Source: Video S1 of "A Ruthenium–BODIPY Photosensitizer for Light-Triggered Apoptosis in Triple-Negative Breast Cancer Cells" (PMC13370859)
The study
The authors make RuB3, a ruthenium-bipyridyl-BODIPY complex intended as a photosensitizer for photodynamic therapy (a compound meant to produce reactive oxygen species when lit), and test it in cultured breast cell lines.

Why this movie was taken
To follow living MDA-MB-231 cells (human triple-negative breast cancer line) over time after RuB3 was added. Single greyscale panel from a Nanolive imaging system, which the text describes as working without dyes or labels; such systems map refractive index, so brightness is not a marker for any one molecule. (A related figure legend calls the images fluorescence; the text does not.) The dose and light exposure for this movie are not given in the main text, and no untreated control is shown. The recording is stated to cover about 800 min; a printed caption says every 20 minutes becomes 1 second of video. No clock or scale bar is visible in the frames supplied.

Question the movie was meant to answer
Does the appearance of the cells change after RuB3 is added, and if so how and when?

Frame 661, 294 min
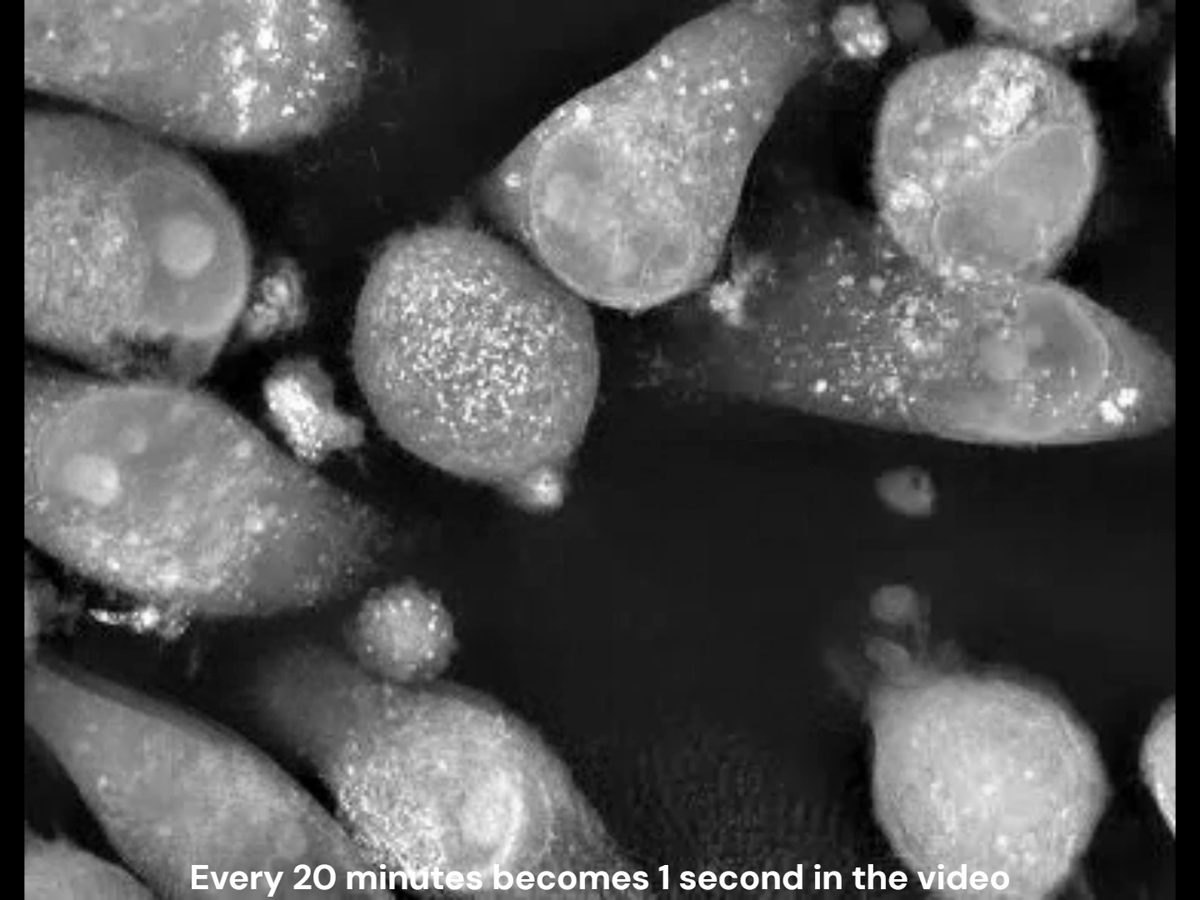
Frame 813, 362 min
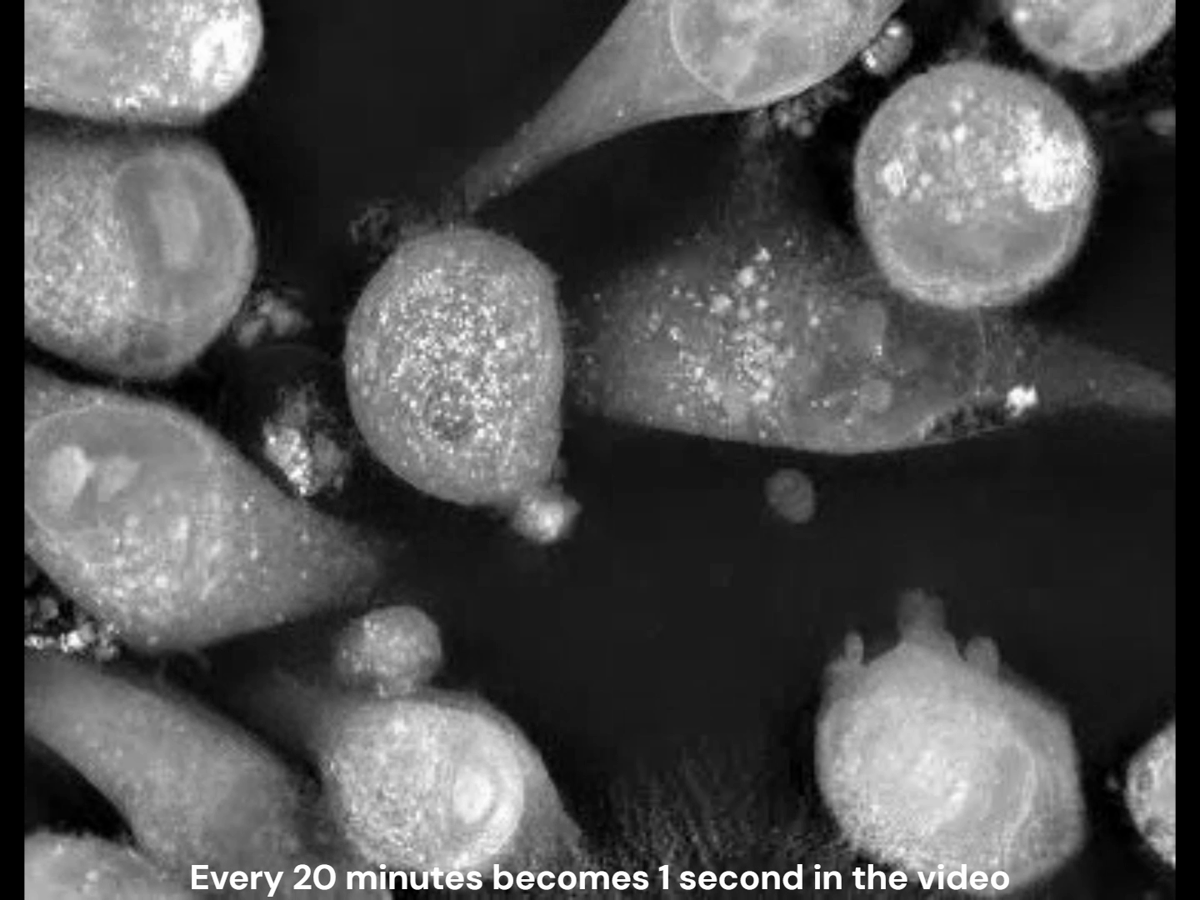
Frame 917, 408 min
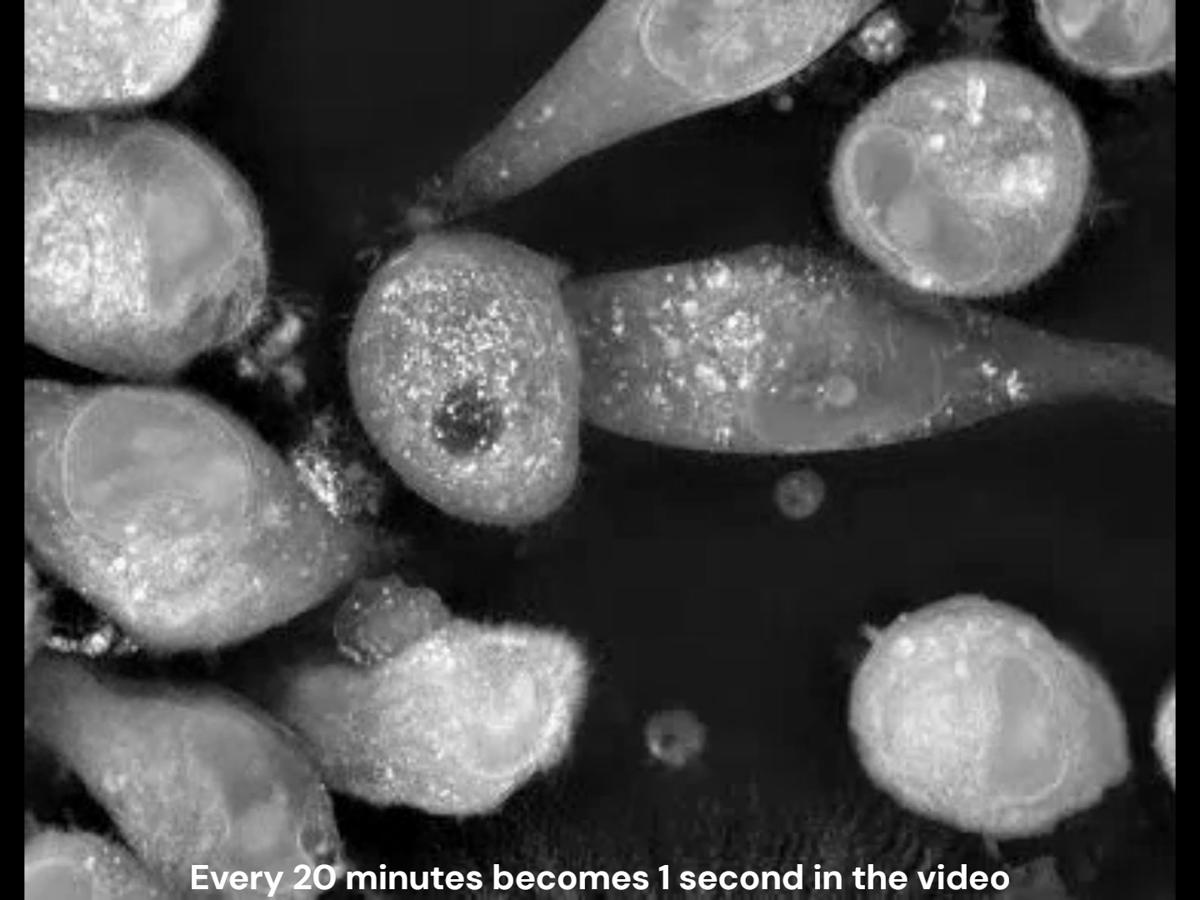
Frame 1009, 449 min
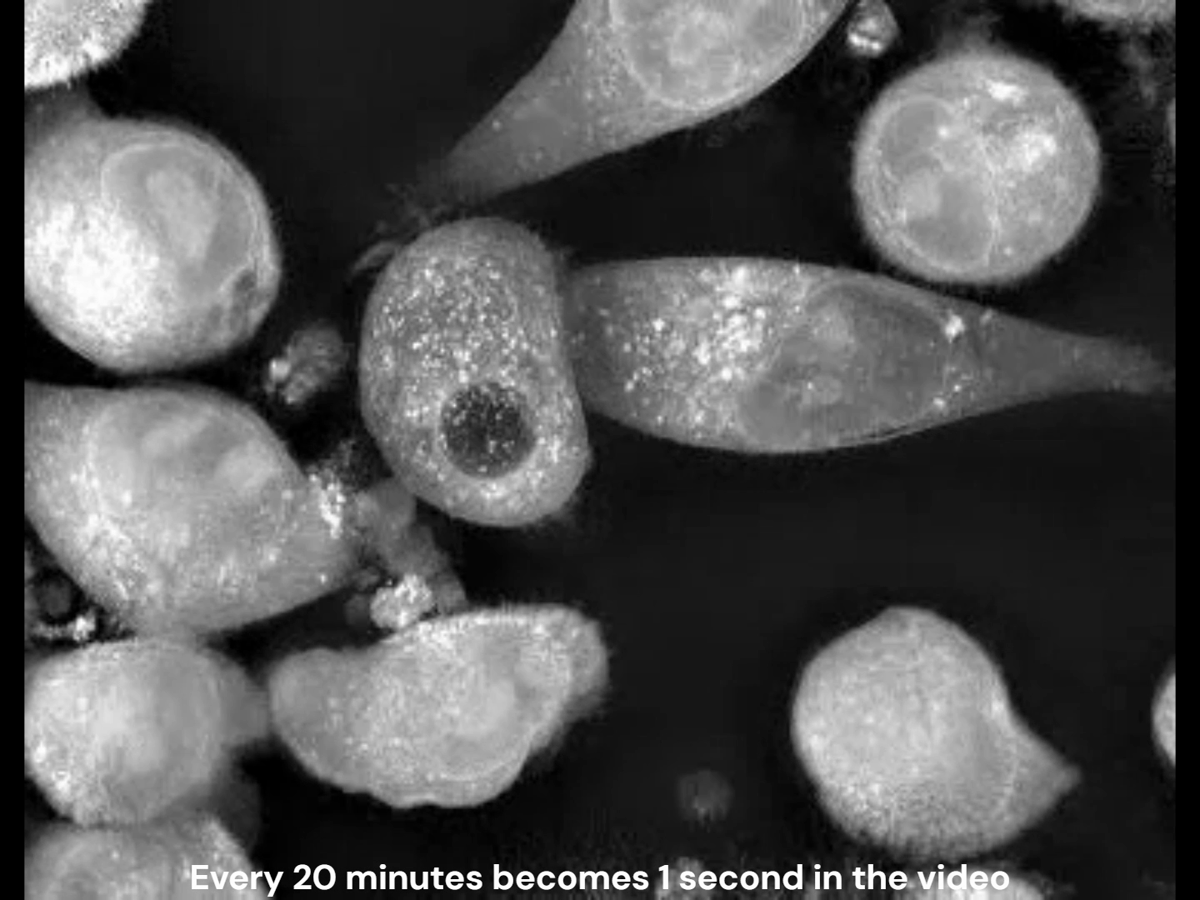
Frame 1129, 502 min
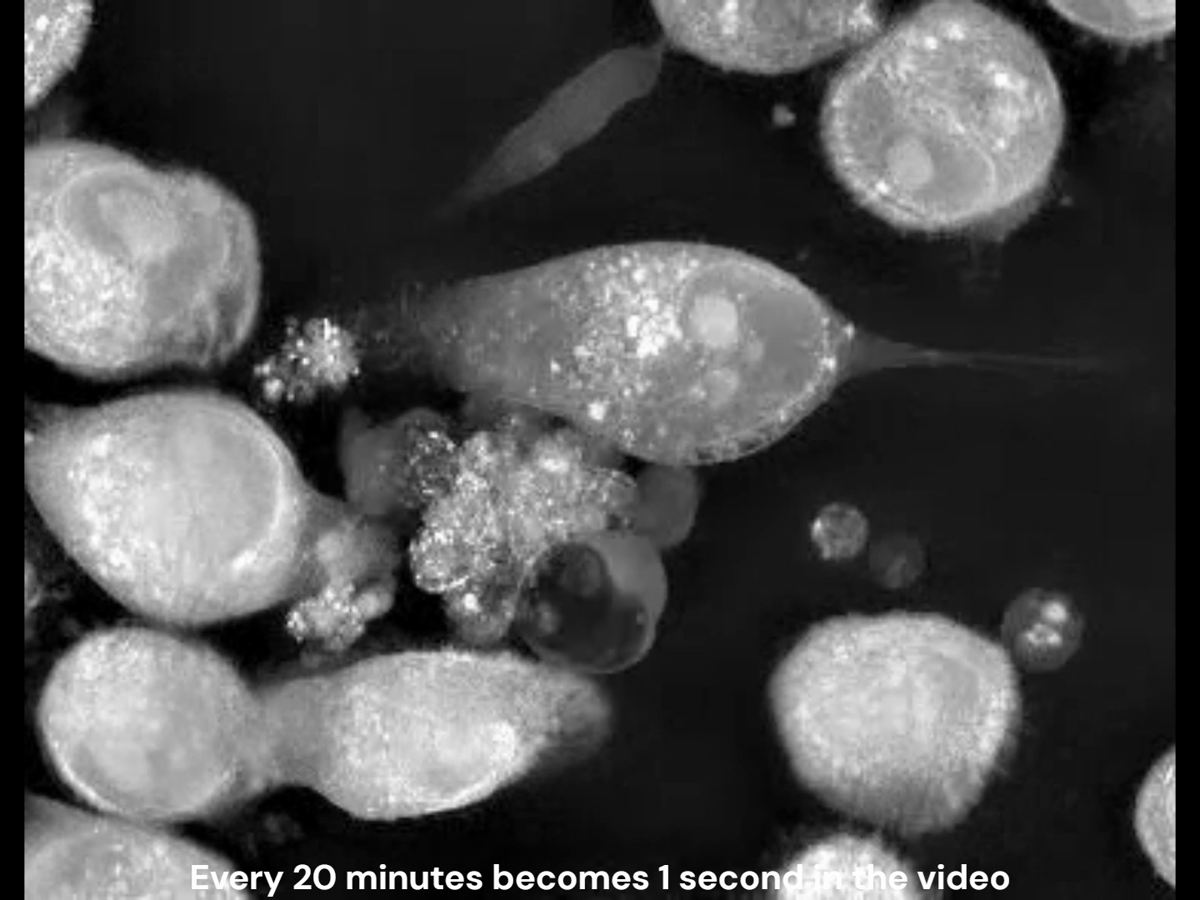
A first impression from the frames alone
One watery vacuole grows steadily for nearly two hours, then the cell collapses within one sampling interval. Seen: a sharp-edged low-index compartment is distinct by about 354 min, enlarges smoothly through 388, 408, 434 and 457 min, and the cell becomes blebbing, granule-packed lobes between 465 and 468. Inference: slow loss of endolysosomal water control, ended by a threshold event such as vacuole leakage or loss of cortical integrity. Growth with one border suggests one dominant compartment. It is the clearest warning sign before a death here, but rests on one cell with no control.

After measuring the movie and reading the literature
Water-filled vacuole, labelled chromatin, grows before cell death
In one of about nine treated breast cancer cells in view, a watery round compartment grew for hours before the cell broke into blebs; the source figure labels that dark disc as condensed chromatin, and whether the compartment helped to kill the cell cannot be told from this movie.

What cannot be tested comes first: there is no z-stack, no label, no untreated or dark movie, and only one cell. Of about nine cells largely in view, one grows this vacuole, and that one is the only one to collapse into blebs between frames 811 and 1150.

The observation holds. A dark round region becomes persistent at about frames 790-805 and grows until 1036, its half-height area rising from about 500 to 5770 px over 33 independent images. Radius rises nearly linearly (R2 0.976), with no speeding up at the end. The darkest grey falls to about 35, against about 140 in cytoplasm and 23 in medium, so it is watery. Between 1045 and 1051 the cell becomes a blebbed, granule-packed body.

Two corrections. Fig. 4 carries a clock that matches the movie at 30 frames per 20 min; on it growth lasts about 160 min, one interval is 5 min and collapse falls near 700 min. And collapse has one transitional image: at 1045 the cell looks narrower, pale lobes have appeared and the vacuole is oval (eccentricity 0.44 to 0.74).

The interpretation is partly supported. Gradual fluid accumulation fits; the endolysosomal source is untested. Leakage as the trigger is not favoured, because the vacuole is still large and sharp when contraction is visible, and a rimmed dark compartment stays on the corpse until 1525 and is gone by 1531. Evidence the other way: vacuole area falls 9-11% just before collapse, image 1051 shows two dark spaces, and the later compartment measures larger. So its identity is inferred, not shown.

The paper pictures this cell in Fig. 4 but points to the disc as condensed chromatin. A disc near the index of medium, arising from nothing, is a poor match. The live-imaging text mentions no vacuole.

Cause is open. The dose was 0.01 uM with an instrument described as using 525 nm, yet flow cytometry at 10 nM with light shows 96.7% viable cells against 97.7% in control. Two cells with small vacuoles did not collapse in view, and another swelled without one.

The nearest paper opened describes a single giant vacuole in detached mammary cells, where it protects; methuosis and slow osmotic vacuoles are also known. What is left is one uncontrolled case of a known kind, and a likely mislabelled feature in Fig. 4.

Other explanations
1. Chromatin condensation (the paper's label). For: none in the pixels. Against: the disc is nearly as low in index as medium and arises from nothing; nuclei elsewhere are grey with brighter nucleoli. No DNA stain, and this cell's nucleus is never visible, so not formally excluded. About 0.04.

2. Vacuole leakage triggers death (first reader). For: a 9-11% area fall just before collapse; one interval could hide a burst; two dark spaces at 1051. Against: vacuole still large and sharp at 1045; a dark compartment persists afterwards. About 0.25.

3. Surface invagination or inverse bleb open to medium. For: medium-like index, no z-stack. Against: round closed outline; a rimmed compartment afterwards, if it is the same one. About 0.12.

4. Methuosis (death by macropinosome filling). For: low-index fluid vacuole. Against: one vacuole covering about 11% of projected cell area at most, then blebbing rather than filling and rupture. About 0.1.

5. Pro-survival giant vacuole of a poorly attached mammary cell. For: rounded cell, single compartment. Against: never fills the cell; the cell dies. About 0.1.

6. Artefact (focus, scaling, repeated frames). Against: repeats are display holds; the disc grows across 33 independent images. About 0.02.

Rivals 2-5 concern trigger, topology or type and are not mutually exclusive.

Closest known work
Nearest opened: PMC11542918 (passages read). Detached mammary epithelial cells with disrupted actin grow one giant vacuole by a macropinocytosis-like route. Same: one vacuole in a rounded mammary cell. Differs: suspension plus actin drug, fusion of many vacuoles, fills most of the cell, protects from death. Left as new here: one attached, RuB3-exposed MDA-MB-231 cell in which a smaller single vacuole precedes blebbing collapse; one cell only.

PMC3118192 (passages read): methuosis; many fused macropinosomes, rupture, no apoptosis. Same: vacuole growth before death. Differs: number and mode of death.

PMC11599563 (passages read): slow LAMP-1-positive vacuoles in hypotonic or ion-depleted cells. Same: growth for hours, low dry mass. Differs: osmotic stimulus, usually several, reversible.

PMC8261248 (passages read): review of fluid balance and methuosis.

PMC11174527 (passages read): label-free tomography of cell-death types; passages found mention vacuoles only for autophagic death.

Not opened, abstracts only: PMC5199013, PMC8773266 (vacuolation before death in MDA-MB-231), PMC4329815. Ten searches gave no exact match, which is weak evidence of absence.

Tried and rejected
Disc-model edge fit: too noisy (radius 44 px at 1021, 38 at 1030, 35 at 1036, 30 at 1045). It suggested shrinkage before collapse, against my reading, so I repeated the area with four thresholds and three filters: the fall from 1030 to 1045 is real in sign but small, about 9-11% at threshold 90. Watershed cell outline: many images leaked or were cut, so only visibly correct ones were used; the outline at 1045 failed, and row-by-row edges also failed in many rows because a neighbour touches the cell. Post-collapse outline: acceptable only from about 1414 on. Acceleration of radius before collapse: not found. 'Warning sign before death' as a general rule: untestable, 1 cell; another cell swells and pales without it. 'Leakage as trigger': not favoured but not excluded. Fate count: by eye, edge cells left out.

